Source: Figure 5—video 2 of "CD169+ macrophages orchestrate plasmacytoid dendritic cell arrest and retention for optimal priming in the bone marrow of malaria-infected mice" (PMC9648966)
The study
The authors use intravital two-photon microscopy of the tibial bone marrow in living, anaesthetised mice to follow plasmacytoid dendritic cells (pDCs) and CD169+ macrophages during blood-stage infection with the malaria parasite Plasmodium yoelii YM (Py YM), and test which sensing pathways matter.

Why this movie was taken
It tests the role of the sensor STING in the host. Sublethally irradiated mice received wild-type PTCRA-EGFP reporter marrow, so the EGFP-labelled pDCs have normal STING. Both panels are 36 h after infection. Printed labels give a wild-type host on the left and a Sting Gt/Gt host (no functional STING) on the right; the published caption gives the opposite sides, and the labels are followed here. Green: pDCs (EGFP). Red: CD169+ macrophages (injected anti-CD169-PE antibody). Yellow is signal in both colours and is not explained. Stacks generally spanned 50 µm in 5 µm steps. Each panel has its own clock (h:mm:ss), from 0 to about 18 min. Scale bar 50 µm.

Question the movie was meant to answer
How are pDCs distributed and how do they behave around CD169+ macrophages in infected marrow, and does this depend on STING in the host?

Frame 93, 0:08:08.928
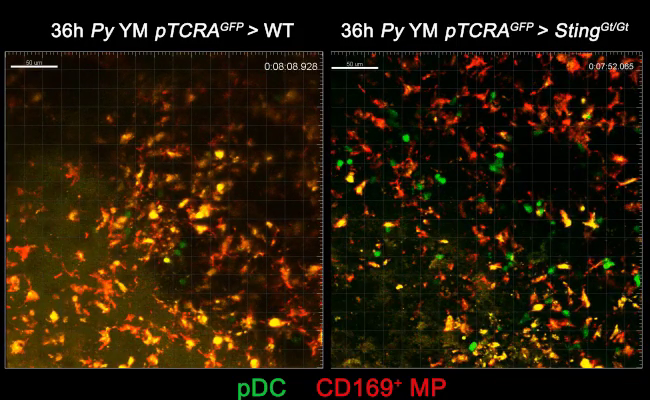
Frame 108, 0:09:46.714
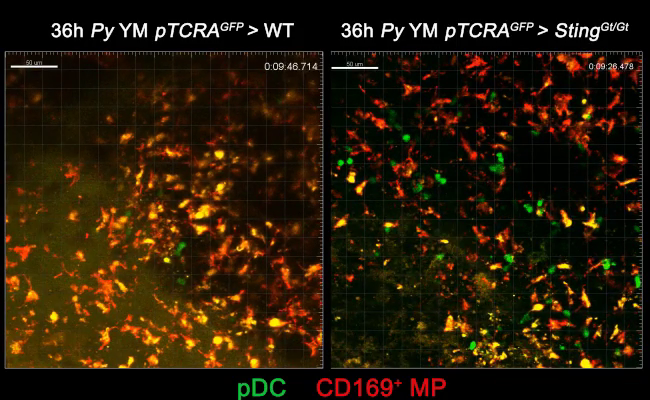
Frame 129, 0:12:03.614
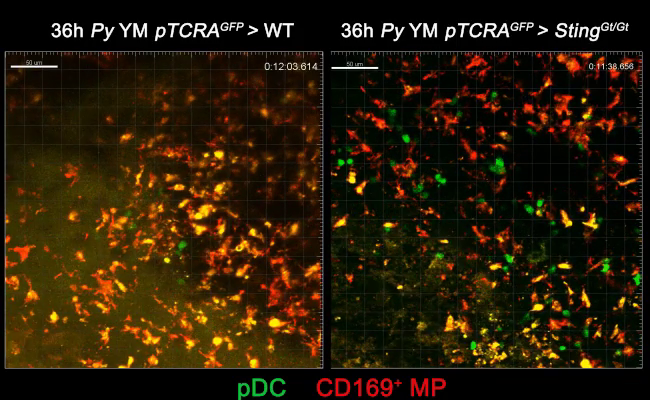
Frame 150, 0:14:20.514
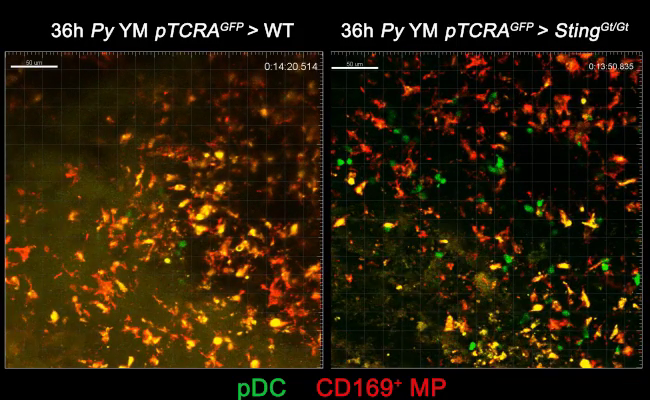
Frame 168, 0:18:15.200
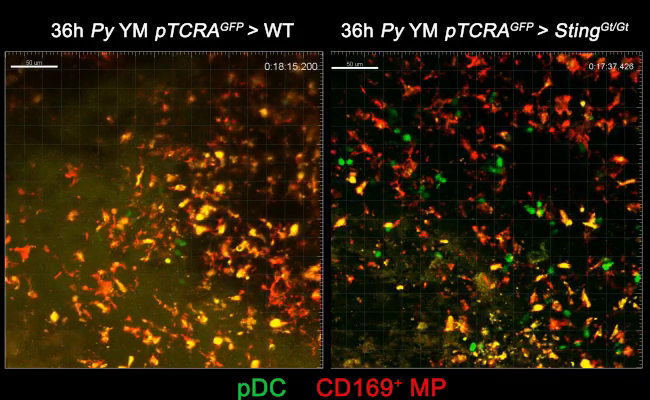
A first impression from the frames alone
A transient thin EGFP strand bridges two arrested pDCs. Seen: a small EGFP body in the gap between the two cells is drawn out into a bright strand that reaches the round pDC by about 14:28 on that panel's clock and is still present at 15:06. By 17:18 the cells are separate, both close to their old places. Inference: arrested pDCs may still sample each other through long, short-lived processes, so cell-body tracking would miss much of their contact. Membrane transfer or a nanotube-like link is possible but not shown. A third, thin cell squeezing through the gap would look similar.

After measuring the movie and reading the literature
A small glowing cell piece briefly stretches
In one infected mouse's bone marrow, one small piece of glowing immune-cell material stretched until it met or overlapped a stationary immune cell, then rounded up again; no second cell was seen joined to it.

What could not be tested comes first. The file is a projection of 5 µm slices, so touching cannot be told from crossing at different depths, and the search for repeats was not finished. Everything below rests on one event, at three of 51 time points, in one movie.

The first reader saw a thin EGFP strand join two arrested plasmacytoid dendritic cells (pDCs) in the STING-deficient host. The strand is real, but no join to the second cell can be seen. From frame 139 a compact EGFP body lies in the gap. At 14:28, 14:47 and 15:06 it is drawn out to about 10 µm by 3 µm and reaches the round pDC: the dimmest point on the brightest path between them rises from 34 to 117-138 and then falls to 26. Towards the dim, process-bearing pDC the same measure is 13-14, near the background of 11; a grid line there had to be interpolated. The separation was not filmed, because the clock skips over two minutes. The strand lasted between 38 and 189 s.

What is the body? Body plus gap green stays stable as the strand forms (5,298, then 5,217-5,373), and the body is back in place afterwards. I infer a third object, a small or squeezed pDC or part of one, at about 50%. Several measurements speak against certainty. The body brightened more than twofold before the strand, and the combined signal was about a fifth lower after it. The dim pDC lost a quarter of its signal while the strand formed and did not regain it. Its brightest spot is about as bright as the body. A faint band ran from it towards this place at frames 91-112. A process or shed piece of the dim pDC therefore remains possible. The one-frame dimming of both pDCs but not the body at frame 151 fits different depths, but similar dips occur at other frames. Nanotube or membrane transfer has no support here and is not formally excluded.

A detector that recovers this event found no other in 5,379 pair checks in the same panel, and no convincing repeat in the movies it reached. One event says nothing about STING.

The source paper shows elongated arrested pDCs (Fig 4) and clusters (Fig 5), and in the passages read measures contact with macrophages, not between pDCs. pDC-pDC clustering is known from isolated cells (PMC5693993). What is left as new is one brief stretch of an unidentified EGFP object towards an arrested pDC: an ordinary shape change, and a reminder that body tracking would not record it.

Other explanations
1) Process or shed piece of the dim pDC, bright because it lies in a better-lit plane: about 22%. For: faint band at frames 91-112 and falling dim-cell sum. Against: no link above near-background level during the strand (13-14 against 11).
2) Process of the round pDC: about 15%. For: the strand merges with it. Against: the body starts apart with a dark gap, and the round cell does not lose green (8,004, then 7,771, 9,149, 10,307, then 8,556); its rise may instead mean overlapping material.
3) Projection overlap or stack motion without contact: about 10%. For: 5 µm steps, one-time-point dips. Against: same shape at 3 of 3 time points, shift at most 0.3 px.
4) Nanotube or membrane transfer: about 3%. Against: about 3 µm wide, no second cell joined, no transfer measured; a nanotube below resolution or brightness cannot be ruled out.

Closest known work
Nearest opened: PMC9648966 (source; passages and Figs 4, 5): arrested pDCs are elongated and clustered. Same cells and state; what is left is one brief stretch towards a neighbour, not described in the passages read.
PMC5693993 (opened, passages): TLR7-activated pDCs form self-adhesive pDC-pDC clusters through CD11a/CD18, with interferon secreted near contacts. Differs: isolated cells and clustering, not a brief strand in marrow.
PMC5788888 (opened, passages): review; nanotube-like links between dendritic cells in inflamed mouse cornea. Differs: those join two cells; here none was seen joined.
PMC11254756 (opened, passages): pDCs monitor marrow megakaryocytes; no pDC-pDC strand in the passages read.

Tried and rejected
A visible bridge between the two named cells was not supported. Repeated frames: frames 1-17 are a replayed preview, each time point is held for 3 frames. Drift was rejected as the cause. A first thin-tail detector missed the known event and its counts are not used. The second found it but did not finish two movies. The frame 151 dip was considered as evidence for different depths and is weak, since similar counts of dips occur at frames 94 and 166.

